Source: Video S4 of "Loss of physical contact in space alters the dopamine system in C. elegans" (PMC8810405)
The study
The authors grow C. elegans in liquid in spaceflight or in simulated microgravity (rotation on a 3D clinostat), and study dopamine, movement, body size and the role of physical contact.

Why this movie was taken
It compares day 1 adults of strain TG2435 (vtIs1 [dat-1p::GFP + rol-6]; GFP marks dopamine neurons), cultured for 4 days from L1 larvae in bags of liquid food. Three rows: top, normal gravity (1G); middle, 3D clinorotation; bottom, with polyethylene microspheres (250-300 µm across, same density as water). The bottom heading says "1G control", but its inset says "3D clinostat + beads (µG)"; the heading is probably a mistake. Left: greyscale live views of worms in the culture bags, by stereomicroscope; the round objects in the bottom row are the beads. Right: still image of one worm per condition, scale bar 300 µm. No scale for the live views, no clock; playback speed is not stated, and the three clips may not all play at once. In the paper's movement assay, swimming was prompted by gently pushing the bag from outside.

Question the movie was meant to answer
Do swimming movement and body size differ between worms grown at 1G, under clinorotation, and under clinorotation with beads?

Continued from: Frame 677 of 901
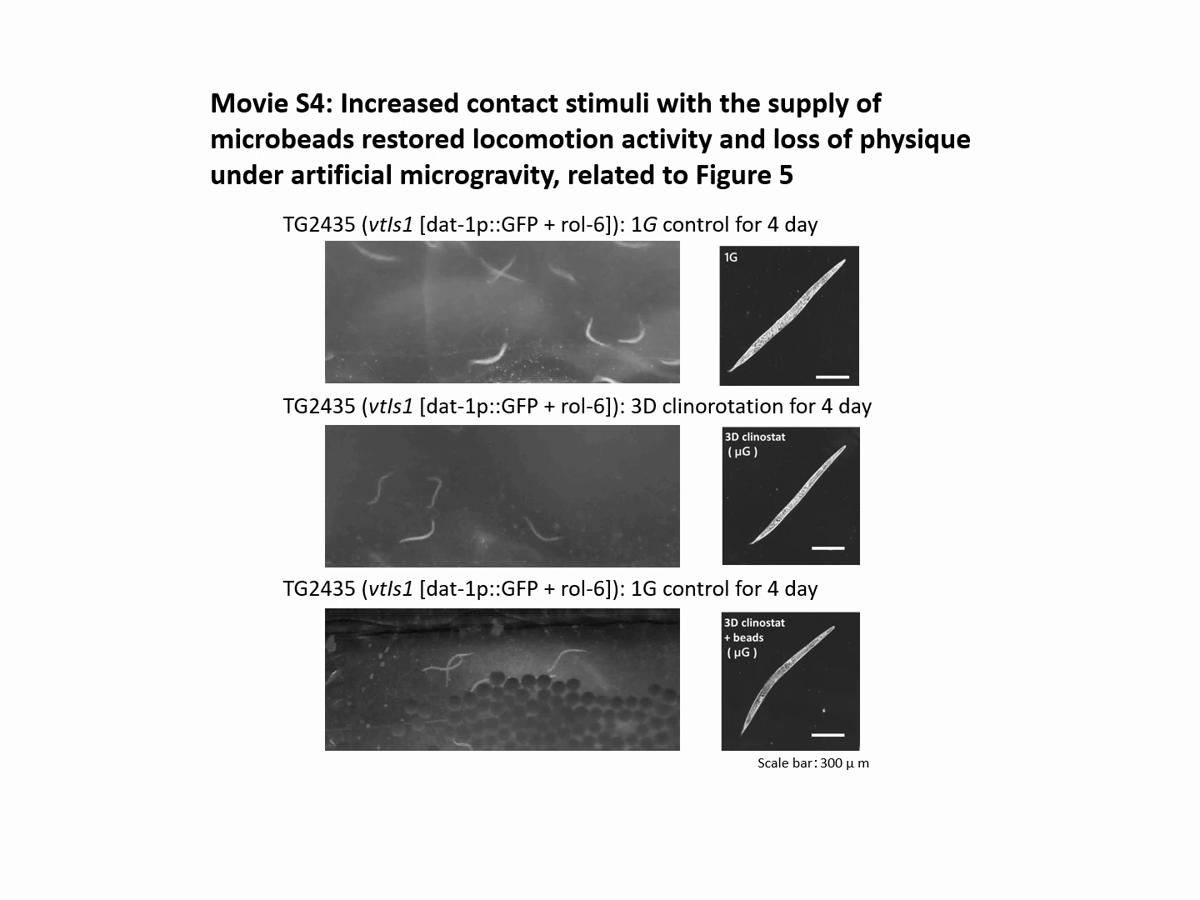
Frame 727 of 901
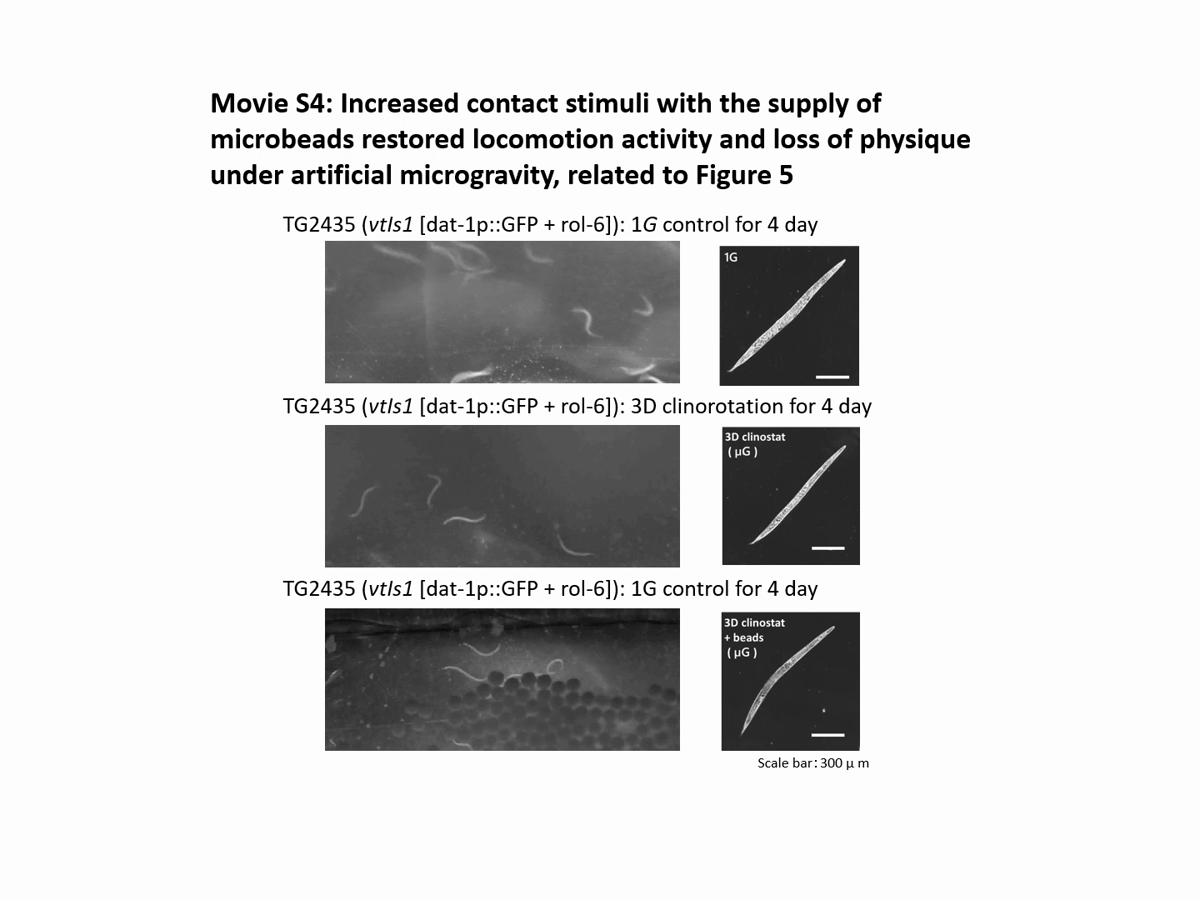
Three clinorotated worms swim steadily around the hooked one, and their strokes clearly propel them. The worm nearest the field's far edge repeats S and C-shaped bends about every ten frames and swims on by half a body length. The worm just below the hooked one has recovered its full pace, with five cycles of arch, U and S, and advances nearly its own length. The third straightens for a few frames and then beats on toward the opposite edge. Opposing body-wall muscles therefore take turns reliably in most clinorotated worms in view. The hooked worm keeps essentially the same shape for a tenth interval.

At 1G, the adjacent pair repeatedly reverses curvature and ends as an S beside a C, while the worm near the lower edge goes from S to arch.

With beads, the crossed pair separates into S-shapes that continue beating. The worm that was slow for so long now curls and swims down to the bed, ending hooked against or just above it, so its inactivity was temporary. Touch is likely there, but no dopaminergic response is visible.

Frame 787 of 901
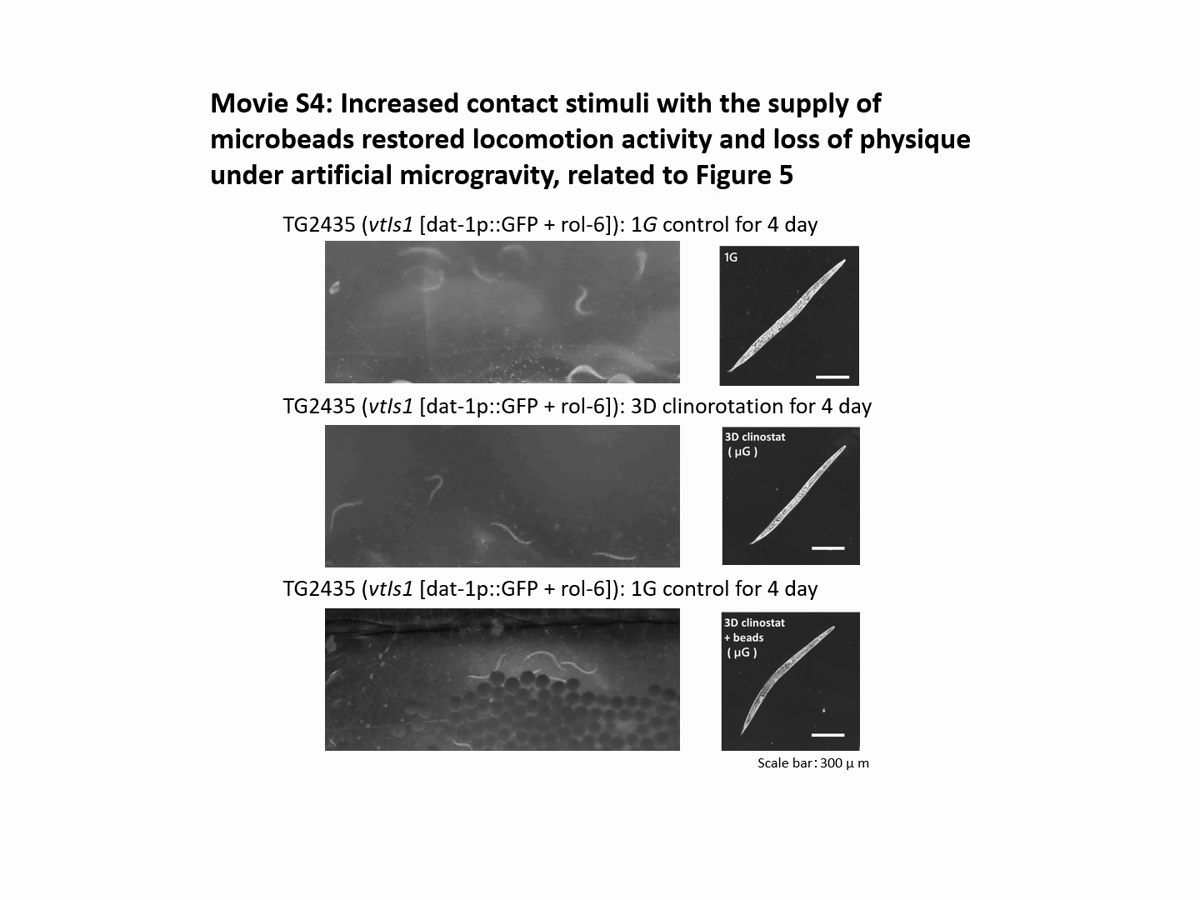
The clinorotated worms convert muscle bending into directed travel here. The worm below the hooked one makes about six cycles as it slides obliquely downward by about one body length, consistent with a bending wave passing along it. The worm ahead of it near the lower edge beats between U and arch at the same pace and advances as far. The worm at the opposite side swims steadily toward the edge of view. All three use about ten frames per cycle. The hooked worm keeps its posture for almost the whole of an eleventh interval, and only at the very end does its bent end begin to move.

At 1G, one stout worm reverses between deep C-shapes with little net travel, taking about twenty-two frames per cycle, half the pace of its beating neighbours in other intervals. Slow, deep bending is thus not confined to clinorotated worms. Another near the lower edge rises from a shallow curve into a strong hump.

With beads, the worm hooked at the bed uncurls and beats just above the spheres. Its neighbour swims along the bed to meet it, and they line up nearly end to end. Beads and partners could thus stimulate cuticle touch receptors together, so this view cannot separate their effects.

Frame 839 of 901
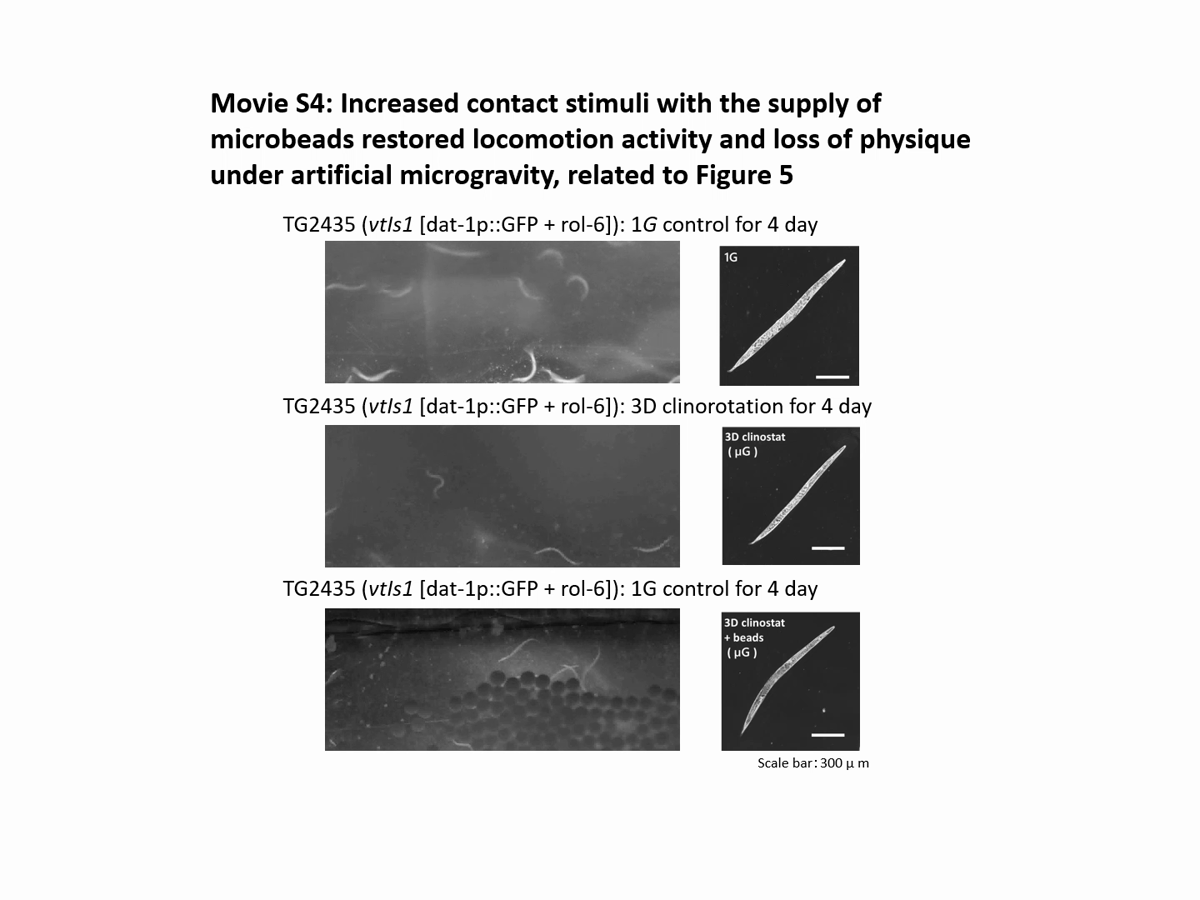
The hooked clinorotated worm moves at last: within about fifteen frames its bent end folds over, the body shortens into a compact curl, and it then relaxes into an S that it holds. Its muscles can therefore still contract, and a rigid or dead body is ruled out; what it lacks is alternation, since no opposite stroke follows in this twelfth interval. Deep quiescence or weak rhythmic drive fits better than a fixed twist.

The three swimmers around it keep beating about every ten frames. The worm at the far edge reaches it and is almost out of view, the worm below glides obliquely by about one body length, and the one ahead nears the opposite edge, so even low-amplitude bending propels them.

At 1G, the worm near the lower edge flattens its hump and swings upright into a deep curve, while another beside that edge reverses from arch to V, both full transfers of contraction between sides.

With beads, the lined-up worms separate, reverse between arches and U-shapes, and two fold together before crossing. Repeated contact does not stop these worms, but offers no evidence of dopamine acting.

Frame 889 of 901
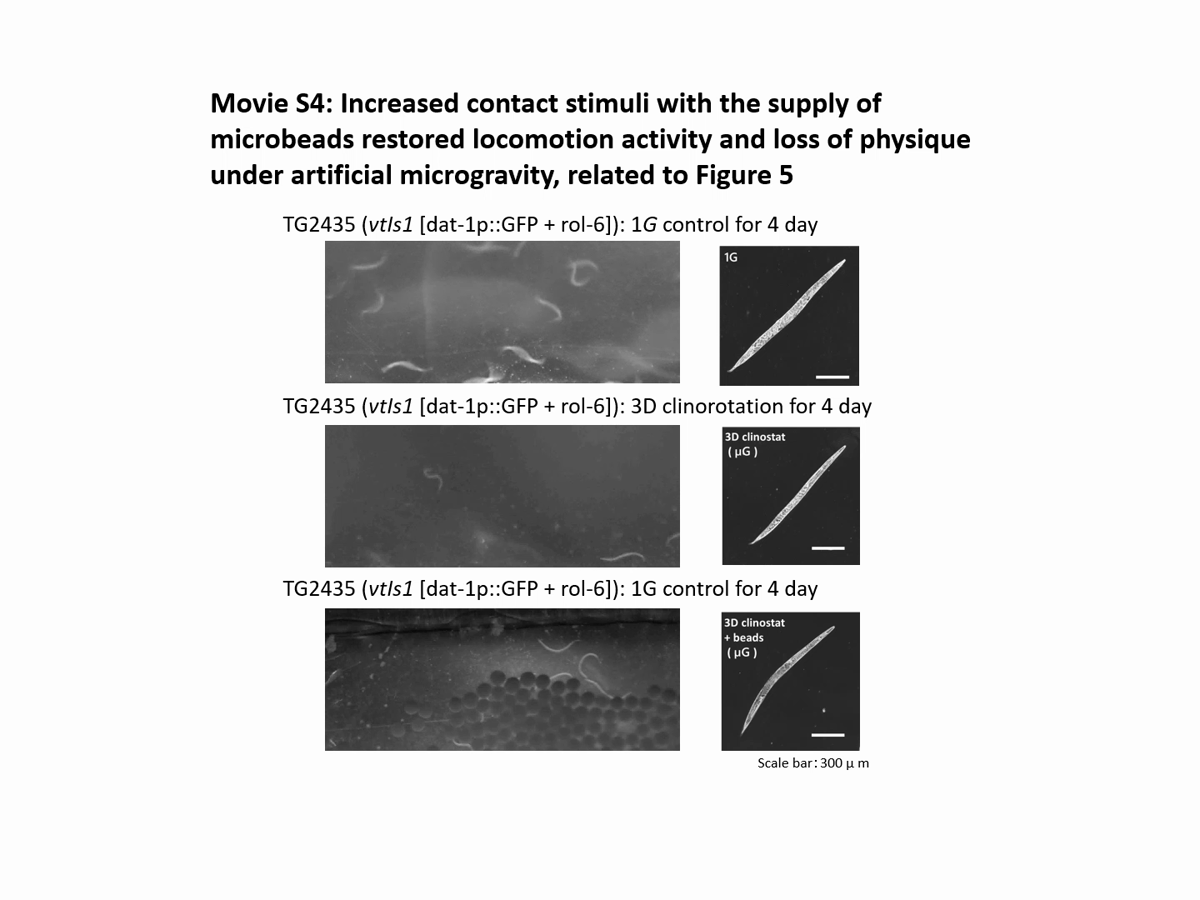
The clinorotated swimmer below the hooked worm couples its bends to clear forward travel. It alternates between U and arch about every ten frames while sliding along the lower edge by more than a body length, and the worm ahead of it swims out of view. The hooked worm remains in place but slowly curls its upper end further over, so muscle activity continues in it without a stroke. This slow, one-sided bending is the opposite of the brisk alternation beside it in the same clip.

At 1G, a worm below reverses from U through nearly straight to an arch, while one above folds from C through S into a nearly closed loop. With beads, the upper slim worm flips between arch and U about every twelve frames as its neighbour curls beside the bed, and the pair separates, still bending.

Swimming thus continues in all three groups to near the movie's end, at similar numbers of frames per cycle. No clear difference in turnover is seen here, though real rates cannot be compared, and the stills show only partial size recovery at best. Any role for dopamine needs the paper's measurements.

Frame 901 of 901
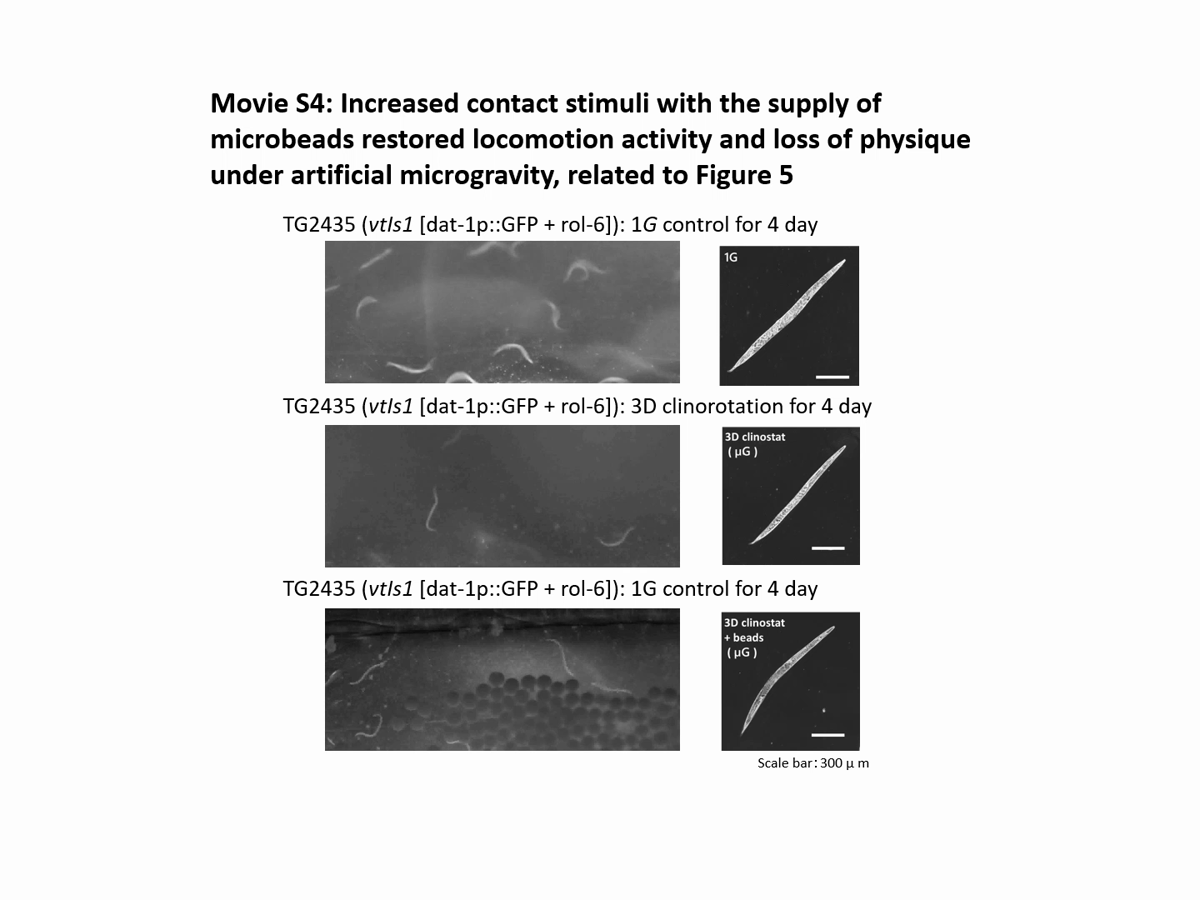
The motor circuits of the swimming worms keep beating to the end, and the clinorotated swimmer matches the pace of 1G frame for frame. At the lower edge it goes from a shallow S to an arch, through a U and back toward an arch in about ten frames, and a stout 1G worm returns from arch to arch in the same number. Unknown playback speeds still prevent comparing real rates. The hooked worm curls its end a little tighter, without a stroke.

With beads, the upper worm also goes from U through arch to U in about ten frames. Below it, a hooked worm opens out after one end nearly meets a neighbour moving along the bed, and both continue bending.

In the last frame the clinorotated and bead worms switch at once to different places and postures, and the displaced beads are back where they began. That is a clip restart, so the hooked worm has not recovered. Reduced size is better supported than slower beating, and dopamine's role remains unseen.

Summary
C. elegans swims by passing alternating dorsal and ventral bends along its body, as cholinergic motor neurons contract body-wall muscle on one side while GABAergic neurons relax the other. Dopamine neurons, some of them touch-sensitive, tune locomotion in other work. No dopamine signal is resolved here.

Worms in all three cultures beat rhythmically from start to end. One clinorotated worm cycles about every ten frames and crosses the whole field, some six body lengths, with a deep turn near frame 541. Two more enter (from about 249 and 449) and swim at the same pace, apart from slow spells around 515–670. One clinorotated worm never swims: it bends slowly, folds into a hook at about 219–235, holds it, and reshapes it at 785–813 without a stroke. Stout 1G worms beat about every eight to eleven frames, with pauses, and often overlap (one pair entangled at about 445–600). Slim bead-reared worms mostly beat every ten to fourteen frames, cross one another, and move in and out of the bed; one lifts a bead at frame 383. At frame 901 the clinorotation and bead clips restart.

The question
The movie answers this partly. Body size has the clearer evidence: in the stills, the 1G worm is longest and thickest, the clinorotated worm about 16% shorter and a fifth thinner, and the bead-reared worm only about 5% longer than the clinorotated one and no thicker. That suggests slight recovery at most, from one animal each.

Movement does not differ clearly. Clinorotated swimmers match 1G worms in frames per cycle and they travel; bead-reared worms are not faster. Sluggish animals occur without beads (the hooked worm and a faint one near the top) and with them (one worm almost motionless at the lower edge throughout, another slow at 521–665). Some 1G worms pause, and one takes about 22 frames per cycle. Playback speeds are unknown and worms are few, so a real difference in rate could be hidden. The on-screen title's "restored" locomotion is therefore not established here, nor is dopamine's role.

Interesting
First, the hooked clinorotated worm is slow from the first frame, stays hooked when a passing swimmer shifts it, and later contracts without alternating. Its muscle works, so low rhythmic drive or quiescence is likelier than a rigid body. In other work, worms in liquid enter quiescent bouts lasting minutes [PMC2834598]. I am confident of the hold, not its cause. Long recordings with calcium imaging of motor neurons and muscle, and a gentle bag push, would distinguish the two.

Second, a bead-reared worm lifts a 250–300 µm bead by roughly 45 µm, and another works itself free of the bed at about 305–477. Beads therefore press on the cuticle, as the experiment intends. Crowded worms at 1G probably touch often as well. In other work, both neighbours and glass beads act as mechanical experience during rearing, through degenerin channels and independently of mec-4 gentle-touch neurons [PMC11756856], while dopamine neurons sense touch through TRP-4 [PMC5370180]. Varying density and beads separately, in trp-4 and mec-10 mutants, would show which route matters.

Third, after two bead-reared worms separate near frame 173, one keeps an end curled for about 75 frames before swimming again, yet later contacts have no such effect. Whether touch caused it is a guess. Filming many encounters and measuring the time to the next stroke would test it.

